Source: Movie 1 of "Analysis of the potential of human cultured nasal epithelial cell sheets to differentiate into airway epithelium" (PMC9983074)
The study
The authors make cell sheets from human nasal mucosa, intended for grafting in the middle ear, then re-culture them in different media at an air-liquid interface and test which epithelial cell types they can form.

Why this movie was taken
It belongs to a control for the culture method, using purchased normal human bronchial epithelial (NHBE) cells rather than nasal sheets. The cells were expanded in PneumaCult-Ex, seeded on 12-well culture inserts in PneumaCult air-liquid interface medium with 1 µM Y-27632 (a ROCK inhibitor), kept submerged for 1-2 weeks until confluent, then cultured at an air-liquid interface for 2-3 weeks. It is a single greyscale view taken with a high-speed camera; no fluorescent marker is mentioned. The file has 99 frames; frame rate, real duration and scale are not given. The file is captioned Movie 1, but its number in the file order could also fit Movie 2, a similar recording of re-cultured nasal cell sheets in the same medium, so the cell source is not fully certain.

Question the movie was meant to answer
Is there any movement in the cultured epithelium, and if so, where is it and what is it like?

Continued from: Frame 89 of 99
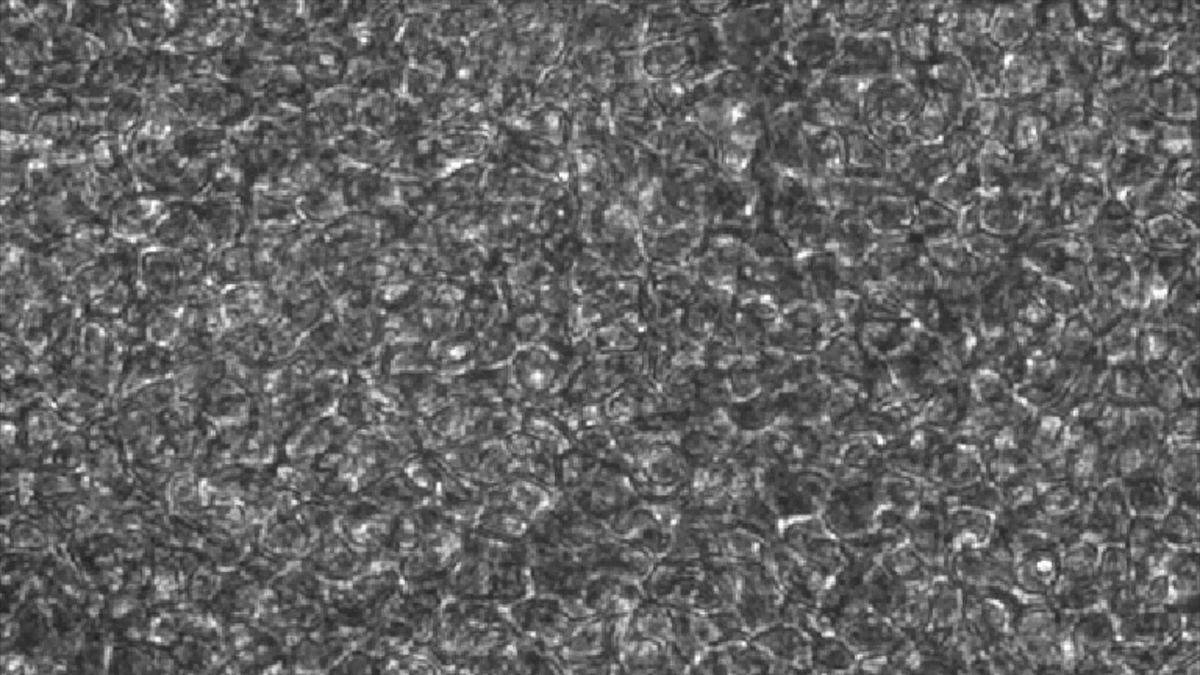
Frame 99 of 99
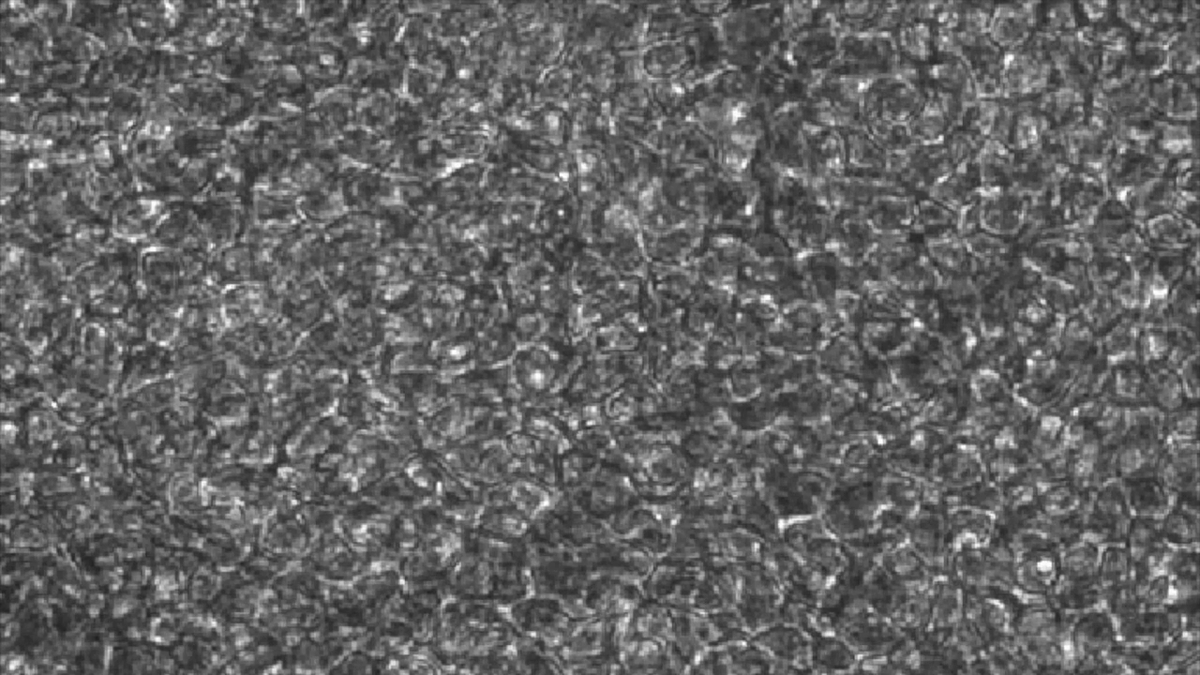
The movie ends with the apices still beating on a closed, stationary sheet. In these last 10 frames the spot near the concentrically outlined cell brightens three times, and the larger darker cell and the end of the bright edge twice each. The concentrically outlined cell and the cell with the dark crescent stay quiet, all keep their borders and neighbours, and no mucus or shed cell crosses them.

The movie's question therefore gets a positive answer. The epithelium moves by rapid, rhythmic flicker at fixed apices in most of the field, stronger in some cells than in others, with a cycle of about 3 to 6 frames that differs between cells. Anchored cilia bending and recovering explain this best; noise would not be rhythmic, and compression or vibration of the whole image would not give neighbours their own rates. The cells themselves do not migrate or contract. Individual cilia, stroke direction and fluid transport are not resolved. A known frame rate would turn the rhythm into a beat frequency, staining for acetylated tubulin would identify the beating cells, and added beads would test transport.

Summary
The airway epithelial sheet stays closed from frame 1 to frame 99: cells keep their borders and neighbours, none contracts or leaves, and no mucus is seen moving. The whole field drifts by only about one fiftieth of a cell width, all parts together, so the cells themselves do not crawl. On this still layer, apices beat throughout. Small regions brighten and dim again and again, in place, with a typical cycle of about 4 frames (range about 3 to 6). The rhythm can be found in nearly all cell-sized patches, though its strength varies several-fold and the weakest patches may only pick up light from beating neighbours.

Neighbouring cells keep their own pace. The larger of the two darker cells cycles about every 3.2 frames, the bright edge beside it about every 5, and a spot near the concentrically outlined cell about every 3.4. The concentrically outlined cell and the cell with the dark crescent belong to a quiet island. Dynein-driven bending of cilia anchored at the apex explains this best, since it repeats, stays in place and need not move the cell.

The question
The movie answers most of it. Yes, there is movement: rapid, rhythmic flicker at fixed apices across most of the field, strongest in scattered spots smaller than a cell and weakest in a few quiet islands. Camera noise has no such rhythm, and stage vibration or compression acting on the whole frame would impose one timing, whereas here patches a cell or more wide differ in rate. The overall strength stays constant from start to finish. Individual cilia, stroke direction and fluid transport are not resolved. Frequency in hertz cannot be given without the frame rate, and undersampling could disguise the true beat. The supplement describes Movie 1 as ciliary beating in NHBE cells and lists the nasal recording as a separate file, so NHBE is the likelier source. Sparser beating islands separated by quiet tissue appear in that nasal recording too.

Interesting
1. Beat rate varies from patch to patch but is similar within a patch, as if each cell, or a few neighbours, had its own clock. In the zebrafish nose, beat rates also form stable patches, and one cell's rate matches that of its patch (PMC9940908). Confidence is high for the differing rates, moderate that patches follow cells. Labelling single multiciliated cells while mapping their rates would test it.

2. No travelling wave stands out, although one carrying half of the flicker would have. The cilia are probably not yet coordinated across cells, perhaps because their rates differ or their polarity is not aligned. Confidence is moderate, and weak or very local waves could be missed. Bead tracking, basal-foot orientation and faster recording would show whether the beating moves fluid one way.

3. Quiet islands among beating cells suggest a mosaic of multiciliated with secretory or immature cells, as expected if Notch sets the fate of adjacent cells (PMC10202488). Confidence is moderate for the islands but low for cell identity, since cilia out of focus would also look quiet. Acetylated tubulin and MUC5AC staining of the same field would test it.

4. The spot near the concentrically outlined cell weakens by about a third around frames 30-42, less around frames 70-78, and recovers each time, while the tissue as a whole does not. Regular sampling of a steady beat would not cause this. Two tufts of slightly different rate overlapping there could, or a real change of stroke. Confidence is low; recording several times faster, with focus on the cilia, would separate them.

